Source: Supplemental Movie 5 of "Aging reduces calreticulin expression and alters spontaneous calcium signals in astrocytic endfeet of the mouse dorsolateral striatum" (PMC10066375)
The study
The authors image spontaneous calcium signals in astrocytic endfeet, the astrocyte processes that ensheathe blood vessels, in acute slices of the dorsolateral striatum from mice of different ages, and test which calcium sources the signals depend on.

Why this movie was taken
It belongs to the test of endoplasmic reticulum calcium stores, in a slice from a young mouse (C57BL/6J, 3–4 months). Astrocytes express the membrane-targeted calcium sensor Lck-GCaMP6f (shown in grey, brighter when calcium rises). Blood vessels are labelled with tomato lectin (red). One confocal field is shown, first labelled "No CPA", then "20 uM CPA". CPA blocks the SERCA pump that refills the endoplasmic reticulum; it was perfused for 15 min before recording, so the printed clock (0 to 199 s) probably skips that wait. Recorded at 1 frame per second. Scale bar 15 µm. Unsure: whether the "No CPA" part is in normal or zero-calcium solution, as the depletions were sequential.

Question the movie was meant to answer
Do spontaneous calcium signals beside the vessels differ between the two conditions in how often they occur, how bright they are or how long they last?

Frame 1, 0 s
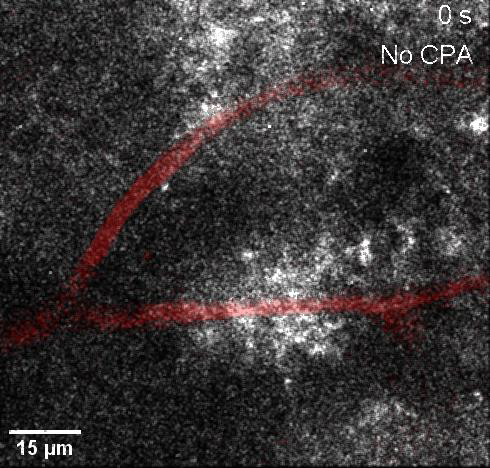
Astrocytes in this striatal slice wrap a branching capillary with endfeet, thin processes through which they exchange ions, water and signals with the vessel wall. Lectin outlines two branches, each about 3–4 µm wide and so of capillary calibre, that diverge from a shared fork. The lectin layer is a single still image laid under the calcium recording, so it maps the vessels but cannot report changes in their width. Lck-GCaMP6f sits at the astrocyte plasma membrane, so it reports calcium in fine processes and endfeet, where the cytosol is too thin for a soluble sensor to show well.

In astrocytes generally, calcium can enter from outside through membrane channels or leave the endoplasmic reticulum through IP3 receptors, and SERCA pumps it back into the store. CPA blocks that pump, so the store leaks empty; signals that need it should fade, while those fed by entry should persist.

Before CPA, sensor signal is strongest on both sides of the middle of the lower branch, in small patches in the neuropil just off it, and beside part of the upper branch. The dark areas between the branches are probably neuronal cell bodies or poorly labelled territory. One frame cannot separate raised calcium from dense sensor-bearing membrane, so the compact bright spots are only candidate events until they rise and fall. If this baseline is already in zero-calcium solution, entry from outside would be reduced too.

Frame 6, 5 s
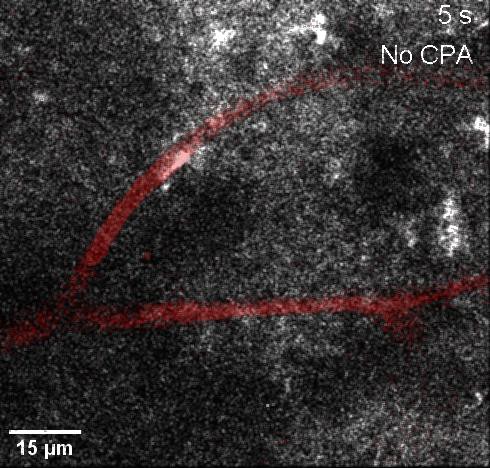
Separate astrocyte compartments are raising and clearing calcium independently. Along the middle of the lower branch, the broad signal on both sides of the capillary drops steeply within about 2 s, then settles to a dim level. Most of that brightness was therefore raised calcium rather than dense sensor-bearing membrane, and the recording began partway through an event. The fall probably reflects calcium export across the plasma membrane and, with SERCA unblocked, pumping into the store.

As it fades, an endfoot on the upper branch switches on: a stretch of roughly 9 µm brightens at 2–3 s and stays bright through 5 s, overlying the vessel as expected of a sheath. The patch farther along that branch dims, so calcium may have spread along the endfoot, or two domains may have fired in turn.

Away from the vessels, one neuropil patch strengthens into a streak while its neighbours fade, and another lights above the upper branch. Such asynchrony argues against one field-wide wave, but does not identify the calcium source.

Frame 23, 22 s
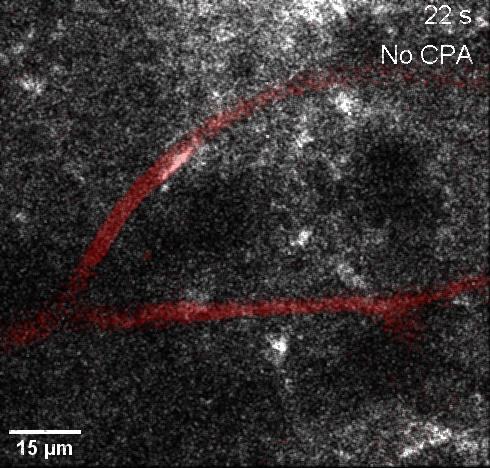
The endfoot on the upper branch is acting as a repeating calcium microdomain. Its first event fades between 8 and 11 s, after roughly 6–8 s, and the sheath stays dim until about 16 s. The same short stretch then brightens by 19 s and is still high at 22 s. No bright patch farther along the branch precedes this second event, which favours a local trigger over spread along the endfoot. A fixed cluster of membrane channels or IP3 receptors could re-fire this way, so recurrence alone does not identify the source.

The neuropil streak decays more slowly, shrinking into separate spots over about 10 s, probably as its branchlets clear calcium at different rates. A fine process below the lower branch lights by 11 s; its vessel-facing end brightens by 14 s and stays high through 22 s. Close beside the same branch, beyond its side spur, a small spot fires alone for about 4 s (8–11 s). By 19 s a short process touching or nearly touching the branch activates too, though most of its sheath remains quiet.

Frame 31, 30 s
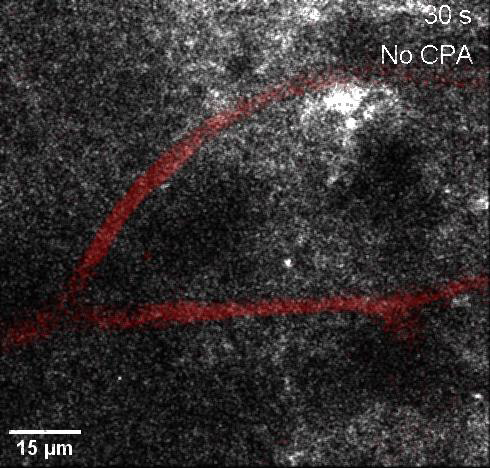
An astrocyte territory abutting the far part of the upper branch builds the largest calcium event so far, and unlike the endfoot microdomain it expands. A spot about 4 µm across at 22 s intensifies through 25 s. Neighbouring processes then join, some along the vessel and one down the edge of a dark, probable neuronal cell body, so by 26–27 s activity reaches some 15 µm from the origin. It is still high at 30 s, with its core clipped, so its true peak is underestimated. Recruitment within seconds suggests regenerative release, with calcium and IP3 opening neighbouring IP3 receptors, though near-simultaneous entry into several processes could look similar. Faint signal at the lower process's far end by 23 s weakens a simple outward wave.

Meanwhile the endfoot's second event ends by 25 s, and the process below the lower branch fades by 30 s, after about 15 s. A neuropil spot between the branches dims, re-fires at 26–27 s and clears by 29 s, so the large event does not synchronise its neighbours.

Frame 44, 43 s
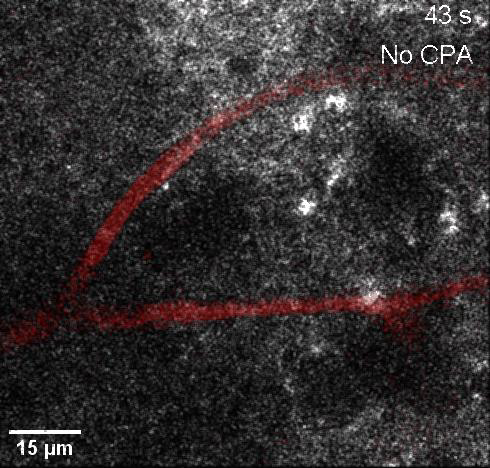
The large event by the upper branch is now collapsing into separate foci instead of travelling on. Its clipped core persists through 32–34 s, while a second focus 8–10 µm back toward the fork strengthens, becoming the brighter of the two by about 39 s. By 43 s the processes between and around them have dimmed and both spots are shrinking. These foci probably have more channels or IP3 receptors, or clear calcium more slowly, than the tissue between them.

An endfoot on the lower branch, near its short side spur, brightens at 33–34 s, strengthens by 36 s, and stays high through 43 s, slightly longer than the upper endfoot's events. Below that branch, the vessel-facing part of the earlier process, or a close neighbour, fires again at 32–36 s and fades by 41 s. Nearer the fork, a spot about 5 µm from the vessel's midline flashes at 37 s and is nearly gone by 39 s, so neighbouring sites can differ severalfold in how long calcium stays up.

Processes around the dark, probable neuronal cell body activate in turn: a cluster on its lower side peaks near 36 s, then the process on its opposite edge relights by 39 s. All of this is pre-CPA activity.

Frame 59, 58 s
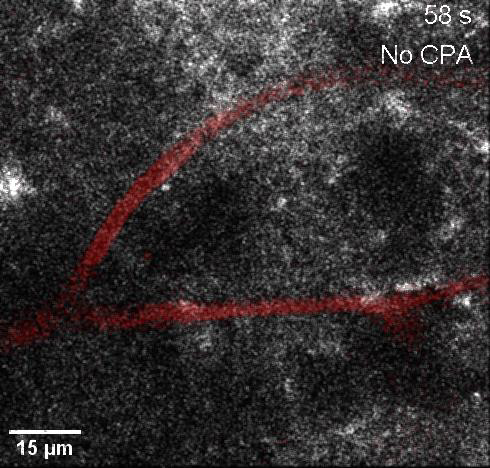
Activity now shifts to the lower capillary, whose endfeet behave as separately firing domains. The endfoot by the side spur dims by 46–48 s, then brightens again at 55–56 s; this recurrence resembles the upper endfoot's and suggests a fixed trigger site that can recover. Beyond the spur, about 8 µm of sheath lights along its whole length at 56 s and holds through 58 s. The two domains start within about 1 s of each other, but some 6 µm of sheath between them stays dim. A shared trigger or parent process, or coincidence, fits that better than calcium creeping along the sheath.

Nearer the fork, another endfoot switches on by 53 s and largely fades by 58 s. A neuropil patch just below it peaks near 55 s, so a connected process may share the signal. The process farther along, below the same branch, fires again at 50–53 s and clears by 56 s. The spot beside the vessel beyond the spur fires once more, now for about 10 s.

Around the dark, probable neuronal cell body, one cluster expands by 46 s, stays high through 50 s, then collapses by 53 s, and the edge facing the upper capillary rises at 56 s. The large event's last foci are gone by 48 s. These repeats enrich the pre-CPA baseline without identifying its calcium source.

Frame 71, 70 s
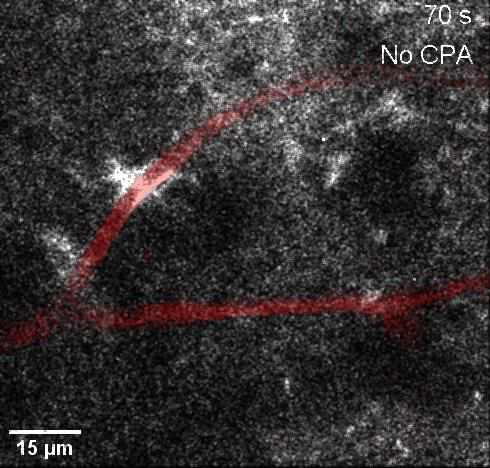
After a brief lull, astrocyte compartments beside the upper capillary discharge together. Between 68 and 70 s an endfoot there goes from near-background to clipped brightness over about 10 µm of vessel, along with a branched process on its outer side. Calcium therefore probably rose in both the endfoot and the process supplying it. A patch beside the same branch near the fork, roughly 20 µm away, lights in the same 2 s, as does a streak beside the dark, probable neuronal cell body. The sheath between endfoot and patch stays dim, arguing against a slow wave along the vessel; a shared parent astrocyte, a common trigger or coincidence could explain the timing. So steep a rise fits regenerative store release, but strong entry from outside could match it.

Earlier, the sheath beyond the lower branch's spur clears by 62 s, after about 4–6 s, while the spur endfoot keeps a weak signal. A neuropil streak above the upper branch peaks at 64–66 s, then fades.

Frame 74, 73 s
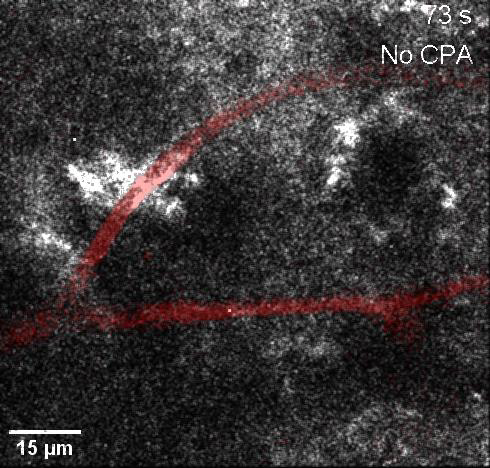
The calcium event at the upper endfoot is now spreading into the astrocyte processes around it. The endfoot core stays clipped, so its true peak is hidden. A compact process on the inner side of the capillary lights by 71 s, and a second outer branch appears at 72 s and clips at 73 s. Another inner process strengthens beside them. Activity on the outer side now reaches about 15 µm from the vessel, roughly twice its extent at 70 s. This stepwise recruitment fits regenerative store release, with calcium and IP3 recruiting neighbouring IP3 receptors, though staggered entry could look similar.

The patch near the fork also extends away from the vessel, and faint signal appears between it and the outer branches by 73 s, modestly strengthening the case for one shared astrocyte.

Around the dark, probable neuronal cell body, a second focus joins the streak and the opposite edge lights by 72 s. The spur endfoot briefly brightens at 71 s, then fades by 73 s, so it does not join the sustained upper event.

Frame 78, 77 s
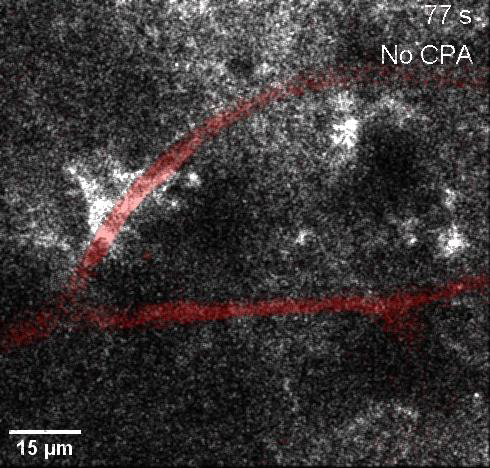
The upper endfoot's calcium event now advances along the capillary toward the fork while its starting point recovers. Through 74 s activity centres on the original core; by 75 s the next stretch of sheath, about 9 µm closer to the fork, is bright, together with an outer process reaching it. The front then stalls there through 77 s, as the outer branches and inner processes dim. Moving about 9 µm within roughly 1 s is within the range of calcium waves in other astrocytes and fits regenerative release, but calcium may have arrived through the outer process rather than along the sheath. This late activation of previously quiet sheath shows that the endfoot's boundary is not fixed. The patch nearer the fork fades, so the advancing event does not re-excite it.

Around the dark, probable neuronal cell body, the near-side streak shrinks to one focus. On the opposite edge, activity shifts about 10 µm toward the lower branch at 76–77 s, perhaps by spread or separate firing.

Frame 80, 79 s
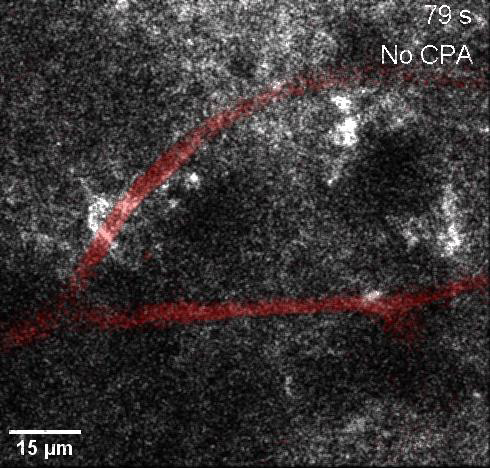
The upper endfoot's calcium event is now contracting toward the vessel. Its outer branches lose most of their signal by 78 s and are nearly at background by 79 s, while the junction where they meet the capillary, and the sheath beside it, stay bright but shrink. The front gains no more ground toward the fork, so the advance has ended. Thin branches probably clear first because their large membrane area relative to volume favours export, with SERCA also free to refill the store; later activation of the junction could also explain its persistence. Age alone does not set the order, since the compact inner process lit by 71 s is still bright.

Around the dark, probable neuronal cell body, the near-side focus gains a second spot toward the upper capillary, and the opposite focus lengthens into a streak by 78 s. Just before the lower branch's spur, a small patch of endfoot lights at 79 s, as the upper event wanes, and may be another firing of the spur domain.

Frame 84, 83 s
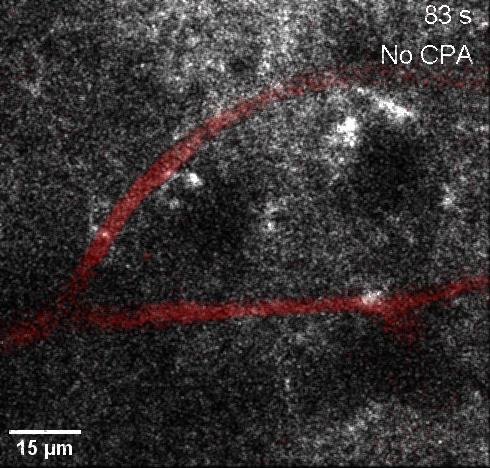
Calcium activity around the dark, probable neuronal cell body is shifting between processes as the upper endfoot's event ends. The endfoot's junction and sheath fade steadily, leaving a tiny spot by 83 s, while the compact inner process is still bright about 12 s after it lit.

Along the cell body's edge facing the upper capillary, a thin process that has stayed moderately raised since 56 s surges at 81 s over about 9 µm, and by 83 s its signal reaches to within about 3–4 µm of the vessel's midline. A standing plateau that suddenly steps up suggests that calcium was already being supplied there and a second source was recruited, though the sheath beside the tip stays quiet. The extension fits short-range spread toward the capillary, but its parts could be activating separately. The near-side focus persists beside a dim gap, so a relay between them is unproven. The opposite streak collapses between 80 and 81 s, leaving a small focus.

The patch before the lower spur strengthens at 80–81 s and holds through 83 s, supporting another firing of that endfoot domain. A neuropil spot between the branches flares at 82 s and dims within 1 s, so event durations vary widely even before CPA.

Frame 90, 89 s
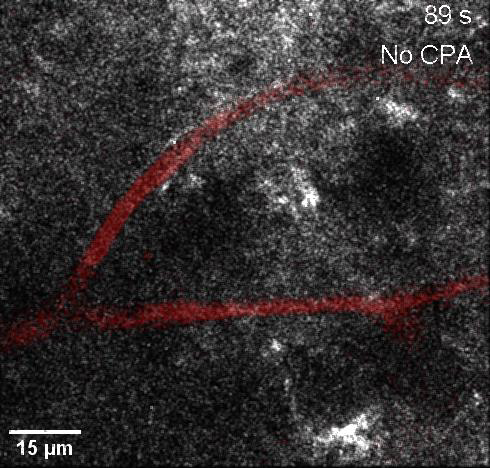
A new astrocyte territory, about 25 µm below the lower capillary, fires strongly. A small focus at 84 s grows and clips by 86 s, when it spans roughly 14 µm, then dims from 88 s. This resembles the large upper event, and such recruitment fits regenerative store release, though widespread entry could match it. A spot about 8–9 µm short of the vessel lights at 89 s, but the thin process between it and the territory shows no rise, so the two may be firing separately instead of passing calcium toward the endfoot. No sheath there has responded.

Between the branches, activity moves about 8 µm toward the dark, probable neuronal cell body between 86 and 88 s, consistent with a short local wave or sequential firing. That cell's near-side focus fades; the signal in its edge process pulls back from the vessel without igniting the sheath, although the process itself stays bright.

As the spur endfoot fades, a stretch of sheath 14–18 µm beyond it fires at 84–86 s, then clears. It starts about 5 s after the spur did, lies mostly beyond the stretch that lit at 56–58 s, and is separated from the spur by quiet sheath, so the two look like independent domains. The compact inner process finally dims after about 18 s.

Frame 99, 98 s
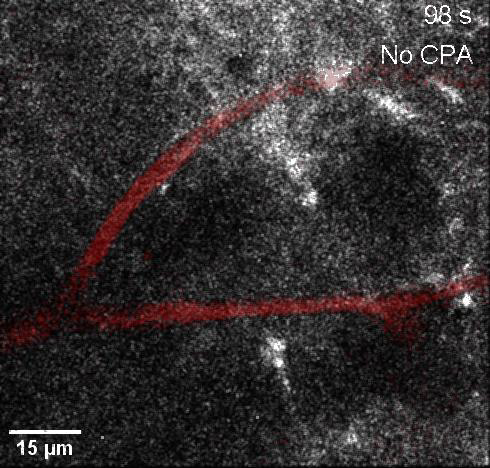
An endfoot on the upper capillary now fires just after signal in a nearby process pushes toward it. The process along the edge of the dark, probable neuronal cell body has stayed bright since 81 s, and at 94–95 s its active tip again extends toward the vessel. Beside the tip the sheath brightens at 96 s, expanding to about 7 µm by 98 s. Calcium or IP3 may have crossed from process to endfoot, though the sites lie about 5 µm apart and could have fired separately. A similar extension at 83 s did not ignite the sheath, so any coupling is conditional.

Between the branches, new foci join toward the upper capillary from about 90 s, reaching almost 20 µm by 98 s at roughly 2 µm/s, consistent with a slow calcium wave.

The territory below the lower capillary collapses by 94 s, yet the process near the vessel strengthens and stays bright through 98 s. Calcium there is therefore probably supplied and sustained locally, while the adjacent sheath stays quiet. The spur endfoot brightens only briefly at 91–92 s; foci beside the vessel beyond it appear by 98 s.

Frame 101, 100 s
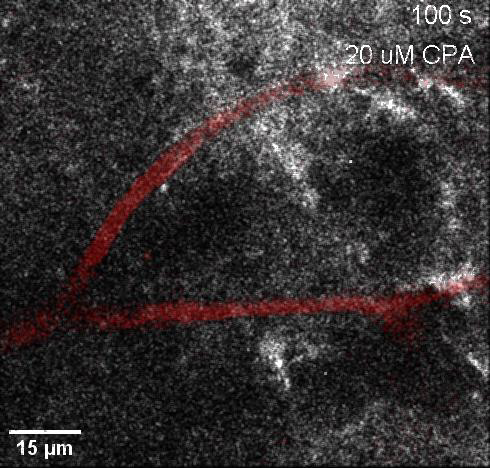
Astrocyte activity continues without a break across the change to the CPA label, so this frame cannot yet show what SERCA block does. At 100 s the upper endfoot, the process leading to it, the activity between the branches and the process below the lower capillary remain in nearly their 99 s states. After a 15 min wait, such a match would be unlikely. This is probably still baseline with the label a frame early, though the next frames must decide.

Beyond the lower spur, separate foci join by 99 s into about 10 µm of active endfoot along one side of the capillary, while the bright spot on its other side dims by 100 s. Calcium probably spread or neighbouring domains fired together, without filling the whole sheath.

The process below the lower branch gains a faint side branch, and farther along a spot at 99 s becomes a streak. On the dark, probable neuronal cell body's far edge, isolated spots become a patchy band, while the upper endfoot begins to fade.

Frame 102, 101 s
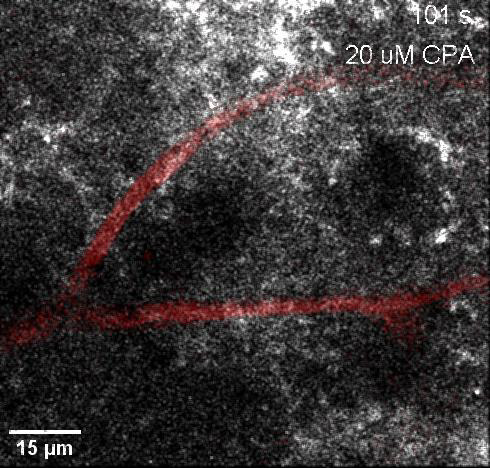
The slice is now seen after SERCA block: almost every active site from 100 s has been replaced within one clock second, too complete a change for calcium clearance alone. This supports the suspicion that 100 s was still baseline, so the real break, probably the 15 min wait, falls here, and no event can be followed across it. The tissue has also moved about 1.2 µm relative to the lectin image, so a site's focus and its distance from the vessel are only approximately comparable.

After CPA, the upper endfoot, the sheath beyond the lower spur and the process below the lower capillary are all dim. The neuropil outside the upper capillary is about a third brighter than its baseline and partly clipped, and the sheath along the middle of the lower branch is brighter by more than half, while the centre of the neuropil between the branches is little changed. A thin arc and separate spots outline the dark, probable neuronal cell body.

Blocked SERCA lets stores leak, and emptied stores can open store-operated entry, so resting calcium may be higher. An event in progress or the shifted position could look similar. Bright spots therefore do not yet show that calcium signals persist, nor quiet endfeet that they have stopped.

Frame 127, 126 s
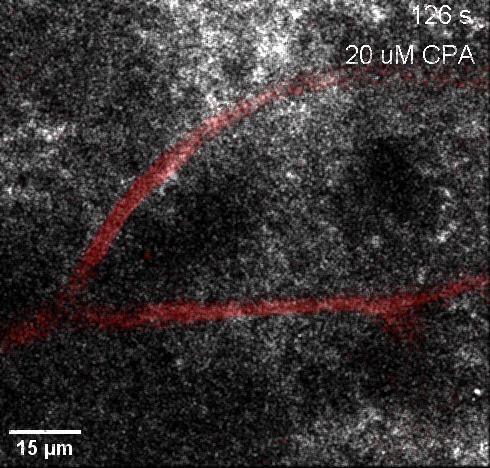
With SERCA blocked, the astrocytes settle into a quieter state, with less of the on-off firing seen before CPA. The thin arc around the dark, probable neuronal cell body largely fades by 105 s and is gone by 109 s, so it was probably a calcium event. Clearing this fast without SERCA points to export across the plasma membrane, probably by calcium pumps and sodium-calcium exchange. A focus lower on that edge fades more slowly, leaving dim spots through 126 s.

The broad signal outside the upper capillary persists, dimming by only about a tenth, as the sheath along the middle of the lower branch does until about 120 s before easing down. Such slow, shared decline weakens the idea of a large event and favours raised resting calcium, dense sensor-bearing membrane or changed focus. One neuropil patch about 20 µm outside the upper capillary brightens gradually from about 109 s, peaks at 118–121 s and fades by 126 s, so some signalling survives CPA.

Close to the far part of the upper branch, a small patch flickers at 109–113 s, but no endfoot shows a clear event. This fits store dependence, though the window is short.

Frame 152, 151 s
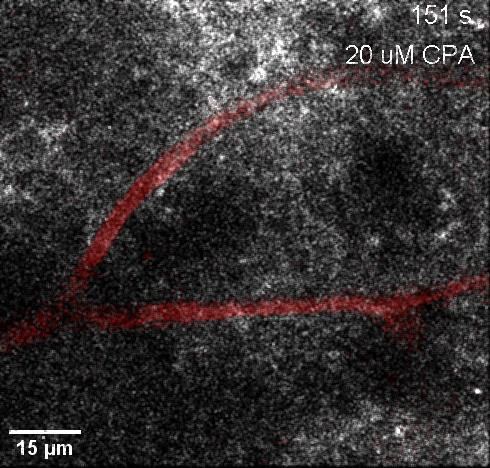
Under SERCA block, the astrocytes keep producing small, local calcium signals, and some arise right beside the vessels, but no large territory ignites as several did before CPA. The arc along the edge of the dark, probable neuronal cell body facing away from the fork relights from about 128 s, peaks at 131–133 s over about 13 µm and fades by 143 s, so a site that had gone quiet can fire again.

Against the inner side of the upper capillary, a spot about 3 µm across is active at 126–134 s. Farther along, close to where the first large event began, a patch fires at 136–140 s, reaching almost to the vessel. In the territory 25 µm below the lower branch, a patch about 4 µm across lights at 134–136 s. Sites that once recruited their surroundings therefore still start signals that stay small, as expected if regenerative release from IP3 receptors is lost while entry, or incompletely emptied stores, still supplies calcium.

On the lower branch, two tiny endfoot spots about 11 µm apart fire in turn, at 146 s and at 147–148 s, the second just before the spur, so endfeet are not fully silent. The broad signal outside the upper capillary persists, further favouring background over one event.

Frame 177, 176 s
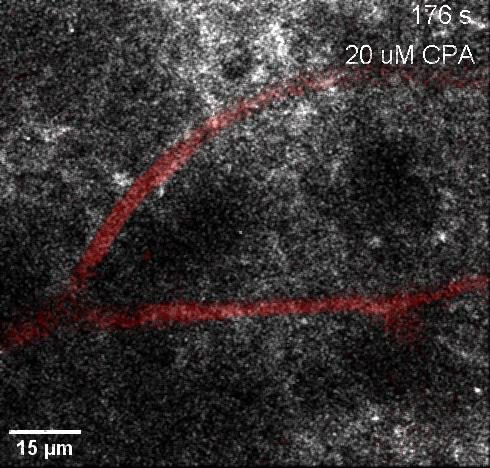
With SERCA blocked, an endfoot on the upper capillary now produces a clear calcium event, so endfoot signalling has not been abolished. A patch of sheath 3–4 µm long, overlying the vessel, switches on at 152 s, holds a steady plateau and falls between 165 and 168 s, so it lasts about 15 s. The adjacent inner neuropil brightens with it, perhaps as part of the same process. Calcium entry across the plasma membrane could feed the event, though incompletely emptied stores remain possible. Its small extent fits lost regenerative release. Slower clearance without SERCA might prolong it, but baseline events lasted as long, so the duration needs no such explanation.

Elsewhere, the lower edge of the dark, probable neuronal cell body relights for about 4 s at 160–163 s. A process about 2 µm across, inside the upper branch, fires at 166–173 s and clears by 176 s. From 175 s a patch against the outer wall of that capillary, nearer the fork, brightens; it lies where the outer process of the 69–79 s event met the vessel, but now fires without recruiting it. No large territory ignites.

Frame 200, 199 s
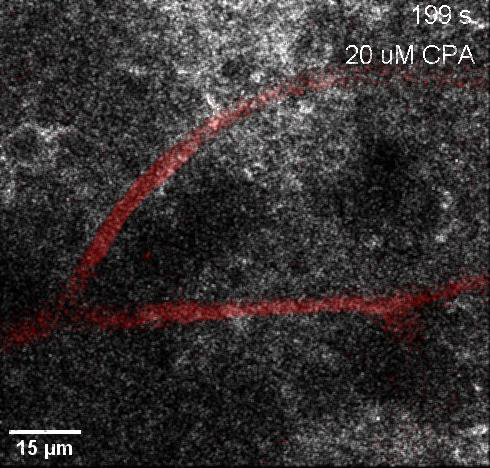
With SERCA still blocked, the astrocytes keep firing small, separate calcium events until near the end of the recording. The patch against the outer wall of the upper capillary stays active until about 183 s, lasting some 8 s, a second perivascular event under CPA. A spot a few µm inside the lower branch flashes at 178–182 s. Between the branches, a neuropil patch lights at 180 s, reaches about 5 µm across at 184 s and is gone by 188 s. Export across the plasma membrane could explain this fast clearance. About 20 µm outside the upper capillary, a process rises from 186 s, peaks at 188 s and fades by 193 s. The dim patch on the middle of the lower branch is steady, so it reads as resting signal, not an event.

Signals that continue after CPA probably draw at least partly on calcium entry, unless some store remains filled; in awake mice, fast responses in astrocyte processes are also seen without IP3 receptor type 2 (PMC10106690). The large, spreading events seen before CPA do not return, which fits lost regenerative release. The signal outside the upper capillary has fallen by about a fifth since 101 s to within a tenth of its baseline, so any rise in resting calcium was mostly temporary here, or partly a fading of the sensor.

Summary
Astrocytes in this striatal slice run calcium signals in many small, largely independent compartments: endfeet on two capillary branches, the processes supplying them, and the surrounding neuropil. Lck-GCaMP6f reports these rises at the membrane. Before CPA, endfeet fired repeatedly for seconds at a time, on the upper branch (2–9 s, 16–25 s) and near the lower branch's spur (33–46 s, 55–58 s, 79–86 s). Some events expanded: a territory beside the upper branch (22–48 s), an endfoot with its outer processes (69–83 s), whose activity advanced about 9 µm along the vessel at 75 s, and a territory below the lower branch (84–94 s). Such spread fits regenerative store release but does not prove it. From 101 s, with SERCA blocked, small separate events continued, including an endfoot event at 152–167 s and a patch against the upper capillary at 175–183 s, but no comparable expansion was seen. Calcium entry, or an incompletely emptied store, probably sustained them. The lectin layer is one still image, so the movie says nothing about vessel width.

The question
Yes for amount, size and brightness; not clearly for duration. Within 3 µm of the vessels' midlines, leaving out the first 15 s of each part, the area active per second fell about 11-fold after CPA (about 7- to 17-fold depending on the detection threshold). At a middle threshold, events went from 21 in 86 s to 10 in 84 s, and their median size from about 24 to 8 µm². At the lowest threshold the counts were nearly equal (34 and 30), so small events survive and the main loss is of large, bright ones; clipping before CPA hides how bright those were. Durations overlapped (median about 10 and 7.5 s; the clearest CPA endfoot event lasted about 15 s). Signalling beside the vessels was not abolished. Limits: this is one field, baseline activity itself varied more than twofold between its two halves, the tissue moved about 1.2 µm across the break, and there is no vehicle control or known baseline calcium solution, so the cause cannot be settled.

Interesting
1. CPA may remove recruitment more than initiation. Sites at or near those that fired large events before CPA fired small ones after it: beside the upper capillary at 136–140 s and 175–183 s, and in the territory below the lower branch at 134–136 s, a patch about 4 µm across where about 14 µm had fired. Entry could start events that store release normally enlarges. Confidence is moderate to low, because the tissue shifted. Registered, site-by-site imaging with a vehicle control and an IP3 receptor blocker would test it.

2. Transfer from process to endfoot may be conditional. A process beside the dark, probable neuronal cell body stayed bright from 81 s, and its signal reached almost to the upper capillary at 83 s without igniting the sheath, but sheath near its tip fired at 96 s just after a second extension at 94–95 s. A threshold or refractory state could explain this, as could coincidence. Confidence is low. Volumetric imaging of one sparsely labelled astrocyte, with IP3 uncaging in the process, would test it.

3. Resting calcium may rise temporarily under CPA. Neuropil outside the upper capillary was about 35% above baseline at 101 s and about 10% above it at the end; sheath on the middle of the lower branch went from about 55% to 25% above. Store-operated entry could do this, but the tissue had shifted, and two other CPA recordings from the study also step up at the break and then fade within seconds, so an acquisition effect is possible. Confidence is low. A ratiometric or lifetime sensor, with an Orai channel blocker and vehicle control, would test it.

